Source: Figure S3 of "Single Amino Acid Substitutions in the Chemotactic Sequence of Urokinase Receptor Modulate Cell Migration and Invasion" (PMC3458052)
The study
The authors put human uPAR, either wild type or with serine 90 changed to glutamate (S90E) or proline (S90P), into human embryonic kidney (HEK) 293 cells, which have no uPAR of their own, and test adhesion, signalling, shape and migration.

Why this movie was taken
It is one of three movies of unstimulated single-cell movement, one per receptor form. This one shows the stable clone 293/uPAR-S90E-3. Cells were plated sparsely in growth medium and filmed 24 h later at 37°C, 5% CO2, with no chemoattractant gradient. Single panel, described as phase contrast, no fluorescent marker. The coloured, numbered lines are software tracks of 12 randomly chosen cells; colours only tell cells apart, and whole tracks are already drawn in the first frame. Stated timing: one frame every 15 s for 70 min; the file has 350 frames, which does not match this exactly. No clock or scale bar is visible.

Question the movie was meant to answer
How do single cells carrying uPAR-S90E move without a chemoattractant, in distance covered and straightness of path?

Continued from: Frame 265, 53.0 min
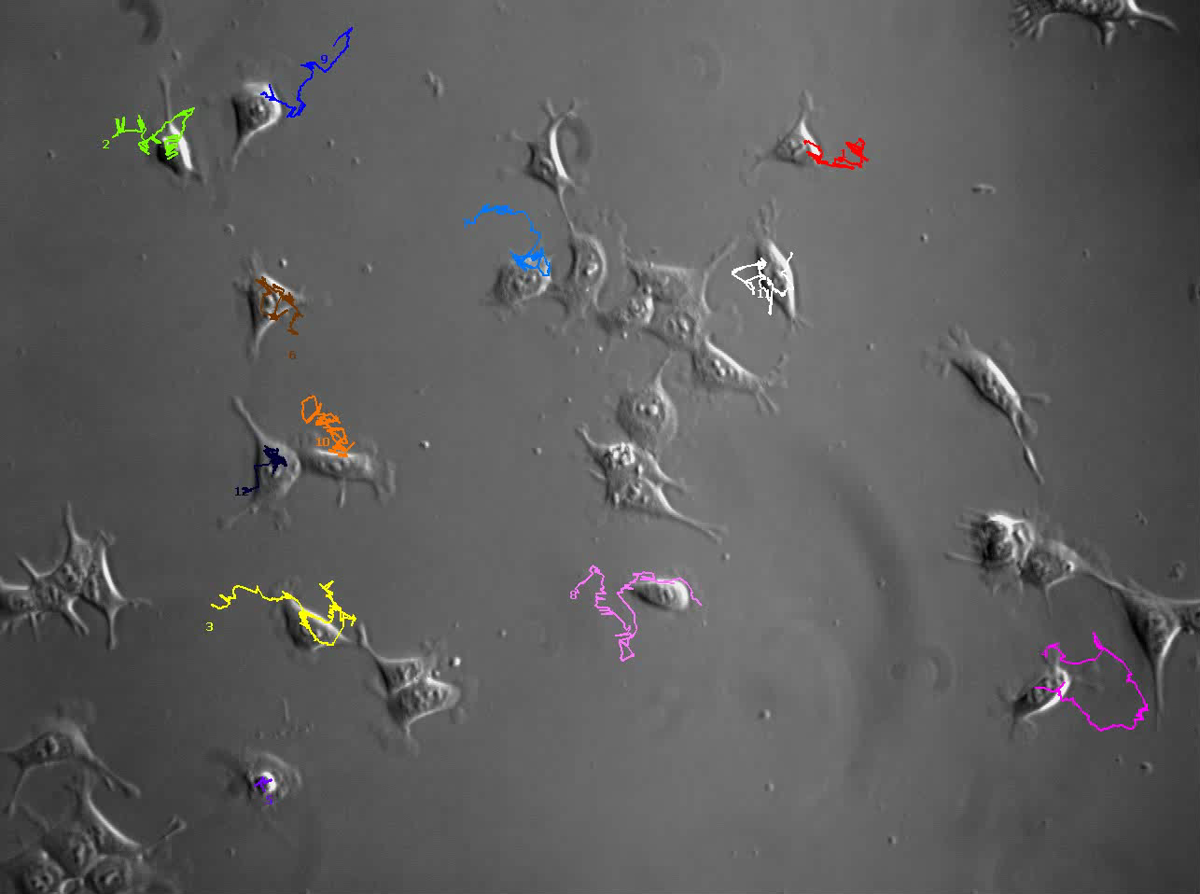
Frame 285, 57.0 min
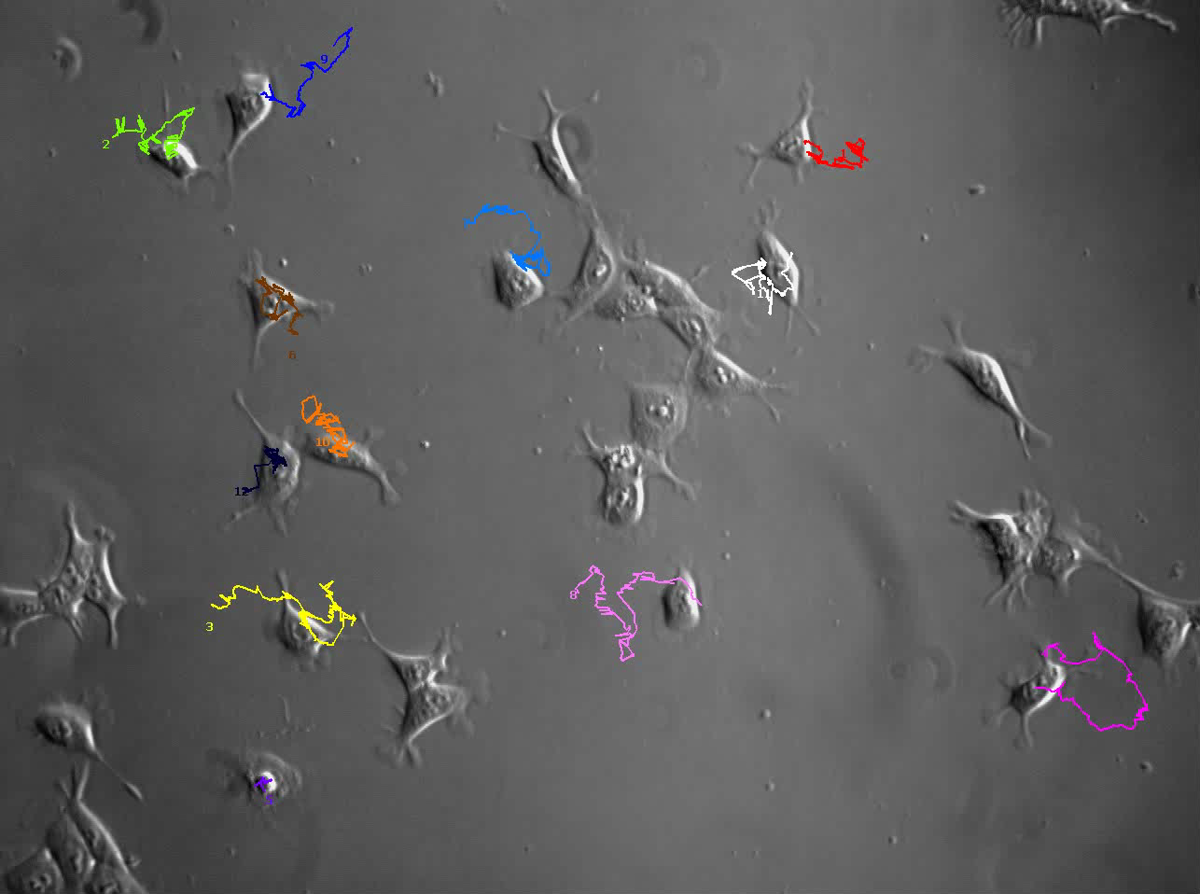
Cell 8 now turns across its own path instead of lengthening along it. Compact and bean-shaped at 53.0 min, it rotates about a quarter turn by 55 min while shifting a little further sideways. It has no long attachments left to hold it, so its few remaining adhesions probably act as a pivot while cortical actomyosin keeps it compact.

The chain's lowest cell thins its long outward process, loses most of it around 55 min, and rounds up with a smooth flank near its site. Cell 2 holds its upper tail until about 56.4 min, then withdraws it within a minute with only a small shift. Both fit tension building until adhesions fail.

Cell 3 parts from its neighbour's process and re-spreads, as does that neighbour. The tracked cell beside the central chain compacts. In the group that divided, the leftmost body flattens and sends out processes from about 55 min, so its contraction was temporary. Cell 5 stays put.

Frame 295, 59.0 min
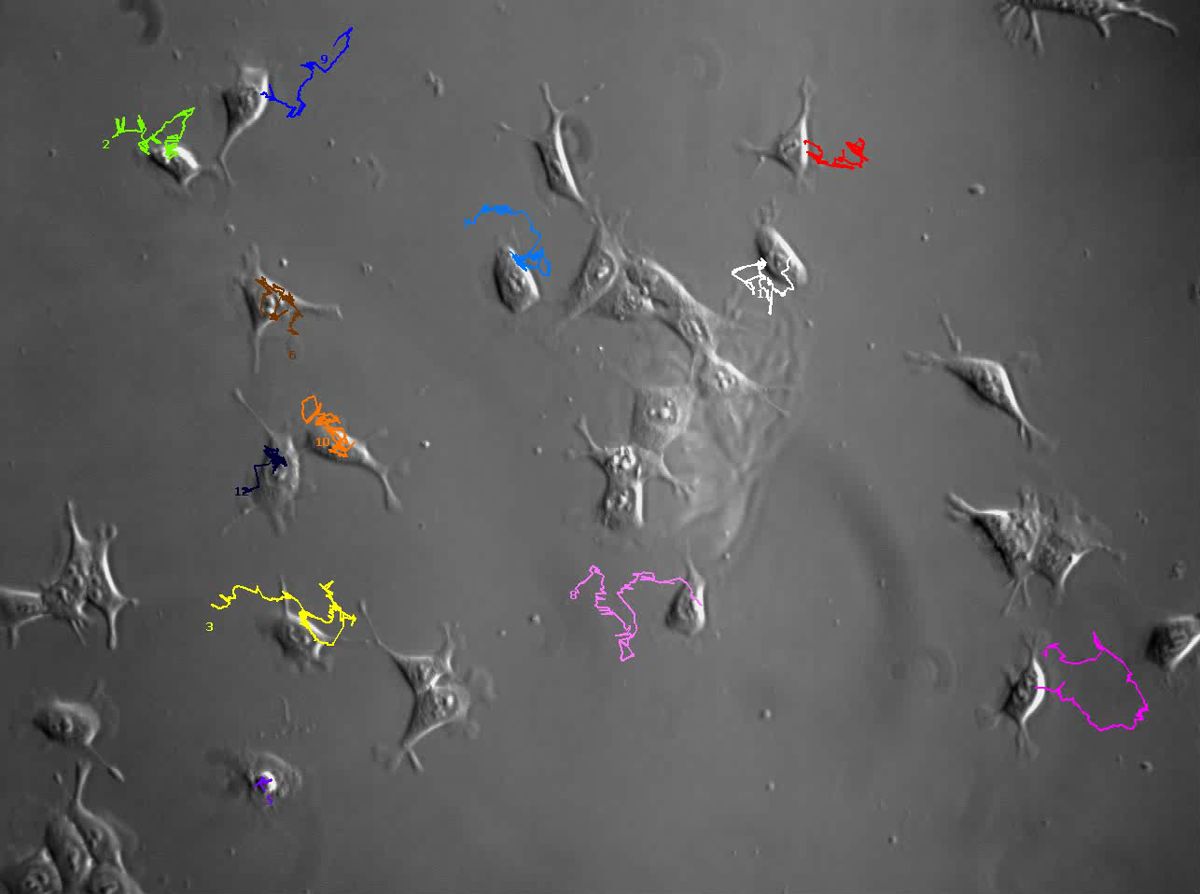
The long tether in the right-hand cluster now fails abruptly. A thin process still joins the upper cell, by now packed into the group that divided, to its middle neighbour at 57.2 min, but it is parted by 57.4 min. The upper cell keeps only a short point, while the middle neighbour contracts into a compact body and shifts away within the same frame. So fast a recoil fits a bridge held under actomyosin tension whose attachment gave way, rather than gradual crawling apart.

Cell 8 changes from a compact oval to a teardrop. Its body moves slightly away from the chain and leaves a tapered tail on the chain side, probably because a few adhesions there still hold. It is thus regaining a front–rear axis, at right angles to its earlier sideways path. Cell 11 withdraws its lower tail by about 58 min and rounds with little travel. The right-hand tracked cell lengthens into a crescent with a smooth convex flank and processes at its ends.

The filmy sheet beside the chain appears suddenly at 59.0 min, so it is probably drifting material, not a lamella. Cell 5 stays put.

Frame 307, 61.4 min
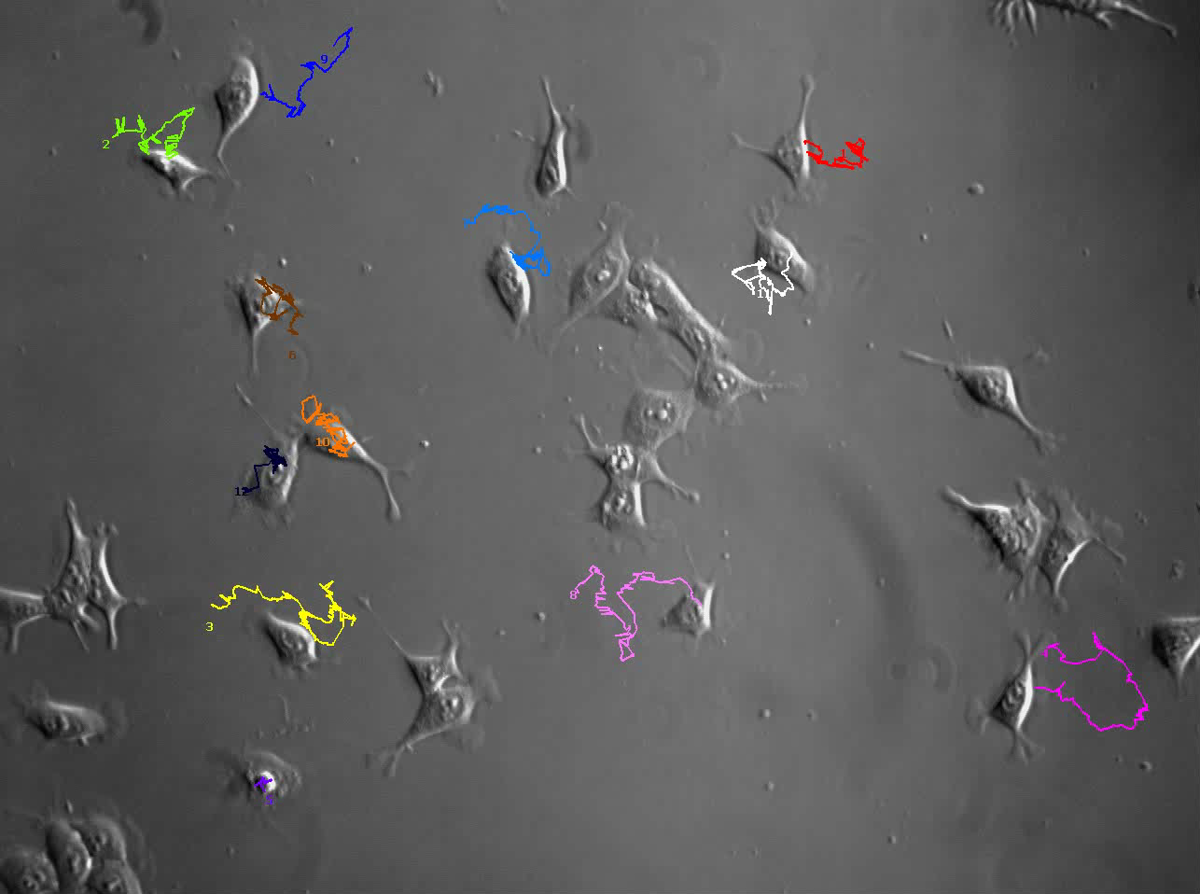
Long processes are drawn in within a minute or two in several cells, but the bodies follow only partly. In the crowded group at the lower left, one cell's long upward process shortens steadily from about 59 min to a curled stub by 60.4 min, and the cell bunches against its neighbours. The isolated cell just above reels in its own bulb-tipped tail over the same minutes. This smooth pace suggests myosin-driven retraction after the tips let go, rather than a snapped, tense link. Cell 6 draws in its side process after about 60 min, keeping its lower tail and moving little. The cell above the central chain draws away from its apparent contact there, gathering into a compact body below one remaining upper process.

Cell 8's front–rear axis does not last. It broadens away from a straight, taut-looking flank, probably bordered by a contractile actin bundle, so its teardrop shape did not commit it to a direction. Cell 3 compacts and shifts slightly sideways, whereas cell 12 thins its upper process and rounds, still reaching cell 10 through one arm.

The filmy sheet is gone by 59.4 min, confirming drifting material. Cell 5 stays put.

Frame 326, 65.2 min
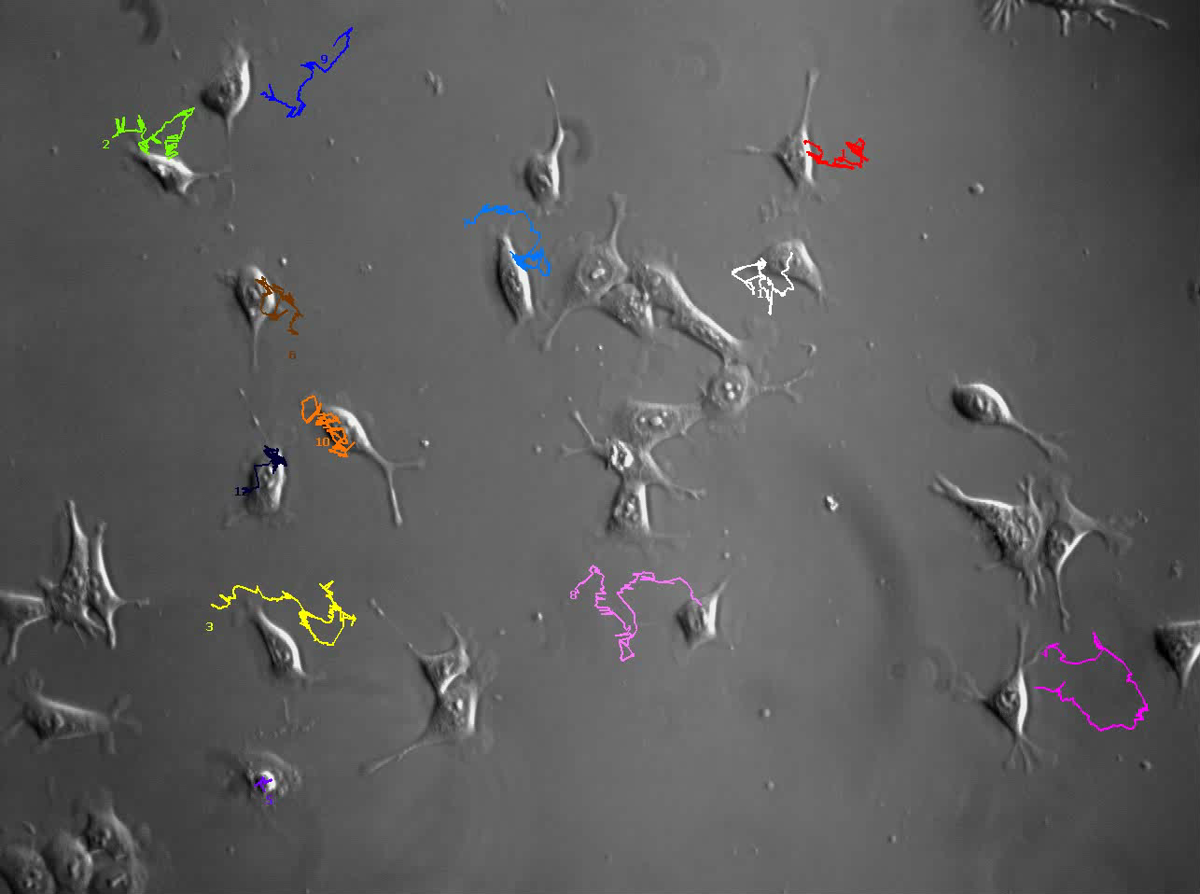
Cells 10 and 12 break their contact, and each contracts on its own side. They still touch at about 62 min but are separate by 63.4 min. Cell 12 then becomes a compact body, leaving beads where its upper process ran, while cell 10 rounds into a teardrop and forks its long lower process. Myosin tension probably helped part them, and new actin assembly the fork, yet neither travels far. Part of their confinement is therefore probably intrinsic, not just mutual tethering.

The cell above the group that divided shows one-sided retraction: its two outer processes shorten to stubs by 63.4 min and are then absorbed, while the opposite tail stays attached. Losing side processes simplifies its axis, but brings only a slight shift.

Cell 3 re-extends from a compact body into a spindle, and cell 8 narrows from its broad shape, drawing out an upper process. The chain's link to its lower right cell thins to a neck as that cell rounds. Cell 5 stays put.

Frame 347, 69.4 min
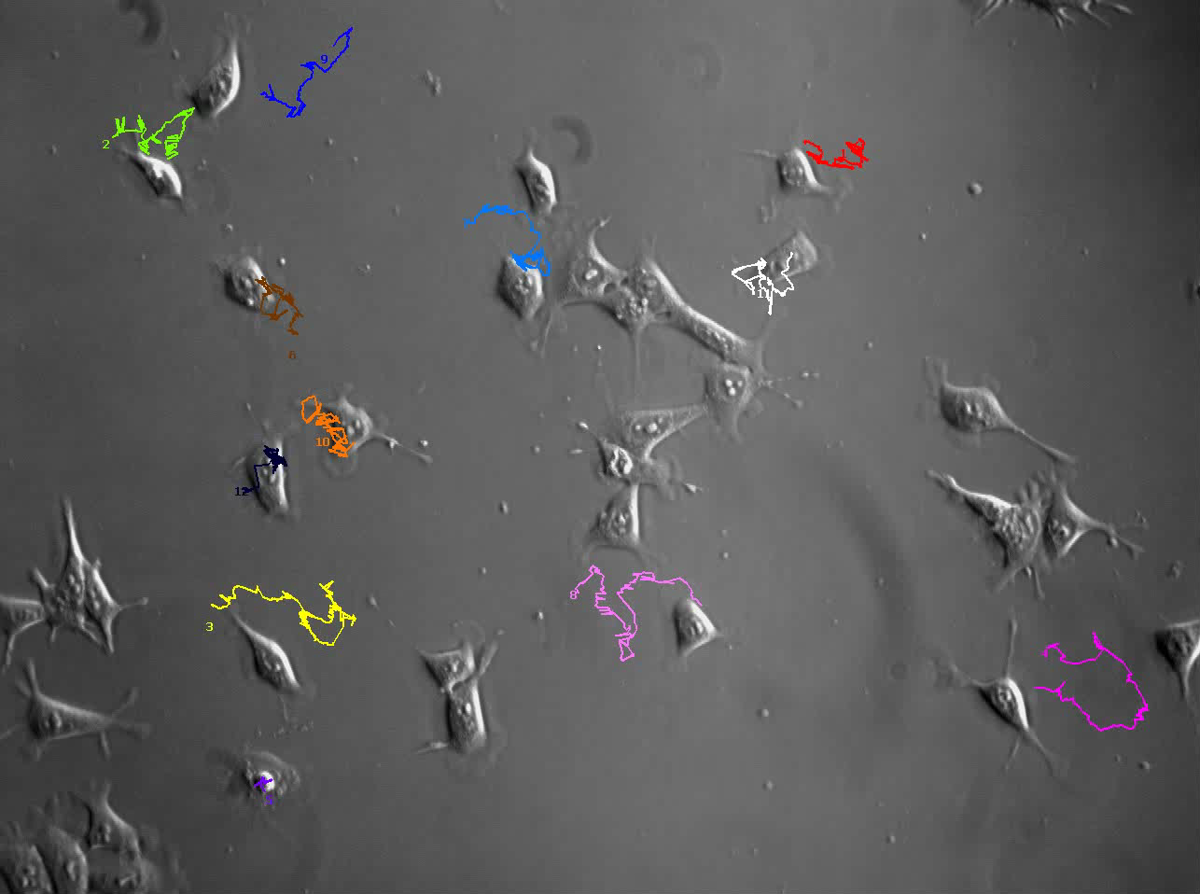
Cell 10 resolves its forked process by keeping one branch: the lower branch shortens from about 66.6 min to a stub by 69.4 min, while the sideways branch persists and the body flattens with thin margins, hardly moving. Unequal adhesion strength probably decides which branch survives myosin tension.

In the two overlapping cells nearest cell 3, the lower one holds its long tail through 68.0 min, then draws in much of it over about a minute. It narrows between straight, taut-looking flanks beside a process running along its partner, so attachment there may hold it in place.

The isolated upper-right cell loses its long upper process by about 68 min and cell 6 its lower tail by about 67 min, and both compact with only small shifts. The cell above the group that divided instead spreads opposite its anchored tail, moving slightly that way.

By the end, these S90E cells combine vigorous remodelling with mostly short travel: most lie within about a spread cell's length of where they began, and cell 5 never leaves its site. Only comparison with the other clones could attribute this to S90E.

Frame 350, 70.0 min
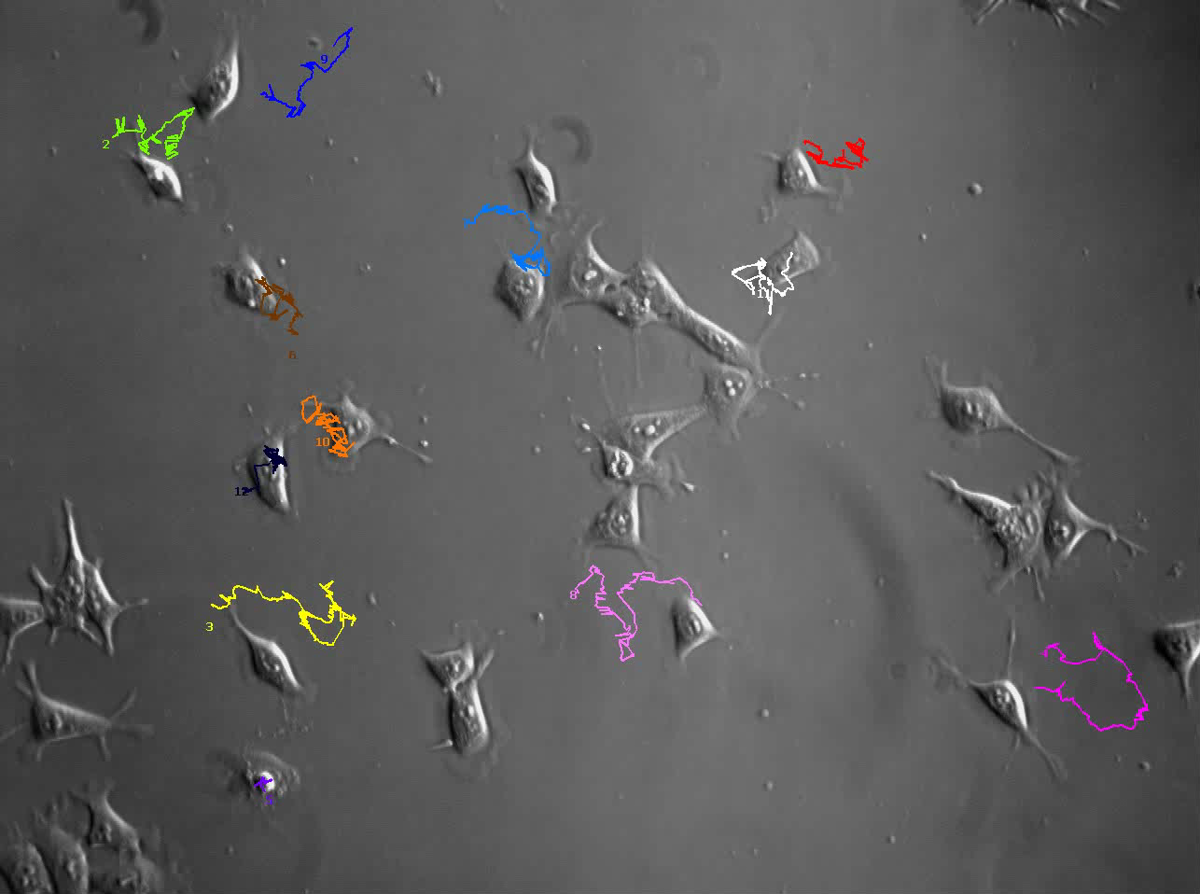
The cells barely change in this last half minute: nuclei, contacts and nearly all processes hold their positions. Remodelling is therefore episodic, with adhesions holding for minutes between sudden releases.

The one clear change is in the lower of the two overlapping cells near cell 3, whose remaining side process shortens further toward the body while the body stays put. This is probably the slow end of the tail recoil that began after 68 min, as leftover membrane and actin are drawn in once most of the tension has been spent.

Cell 3 keeps its spindle shape. The row of beads and the short fibre beyond its lower end stay fixed; they have lain there since the first frame, before cell 3 came near, so an earlier cell probably left them on the substrate. Cell 10 retains its sideways branch without advancing along it.

Cell 5, again unmoved, has a bright, refractile centre within a thin, granular margin. It may be unhealthy, so its immobility is weak evidence about S90E-dependent motility.

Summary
These HEK 293 cells carrying uPAR-S90E move by repeated protrusion, adhesion and tail release. In general, Rac- and Cdc42-driven actin extends the margin, adhesions hold it, and RhoA–ROCK–myosin tension frees the rear; the movie shows shape only, so these molecules are inferred. At the start most cells are spread, many in contact. Retraction and re-spreading begin within minutes. Cell 2 steps after losing a tail near 8 min and again near 36 min. Cell 3 advances steadily sideways until about 42 min, then drifts partly back. Cell 8 loses its chain thread by 13.6 min and its strand to the pair at 48.6 min, and then steps away from the pair. Contacts also break and re-form: the group of three snaps apart at 33.2 min, and its round cell divides, with a furrow by 43.5 min. Cells 10 and 12 separate by about 63 min, yet neither travels far. Adhesions hold for minutes between sudden releases, and release gives displacement only in some cells. Cell 5 never leaves its site.

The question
Largely answered for this field: unstimulated S90E cells are active but cover little ground. Followed in 7-min steps, the twelve tracked cells end a median of 72 pixels, about one spread-cell length, from their starts, along paths of about 150 pixels. Cells 8, 9, 3 and the right-hand tracked cell cover the longest paths; cells 8 and 9 end farthest away, and cell 9 keeps its direction best of these. The right-hand cell loops back. In the companion movies, nine wild-type and nine S90P cells end a median of 179 and 244 pixels away. Their paths, in the cells followed throughout, are about 470 and 380 pixels and do not overlap those of S90E. Straightness (net over path) is about 0.46 for S90E, 0.37 for wild type and 0.68 for S90P. So short distance, more than unusual turning, sets S90E apart from wild type; S90P is both faster and straighter. This assumes equal magnification and frame interval, and rests on one clone and one field each, with contacts differing between fields. Several drawn tracks stop around 50–60 min, short of where the cells end.

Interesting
First, tail release often brings no travel (cell 6 near 13 min, the isolated upper-right cell near 31 min). Remaining adhesions may limit movement more than contractility does, which could also explain the short paths of S90E cells. I am moderately sure; imaging paxillin and myosin, with partial ROCK inhibition or different vitronectin densities in all three clones, would test it.

Second, thin beaded strands carry tension between separating cells. When cell 8's strand breaks at 48.6 min, its bead recoils quickly, then ever more slowly; partners also jump apart at 33.2 and 57.4 min. I am fairly sure of the tension, less sure that it biases "single-cell" tracks. Laser cutting of strands, or comparing isolated with touching cells, would test both.

Third, retracting cells leave beads and a detached tail fragment on the substrate (upper-right cell at 48.9 min, cell 12 by 65.2 min). These could be broken retraction fibres or migrasomes, which in other work begin as tension-driven swellings on such fibres and are stabilized by tetraspanin-4 (PMC9950420); they might carry GPI-anchored uPAR. I am fairly sure they are cell remnants, but uPAR content is a guess; staining for uPAR and tetraspanin-4 across all clones would show it.

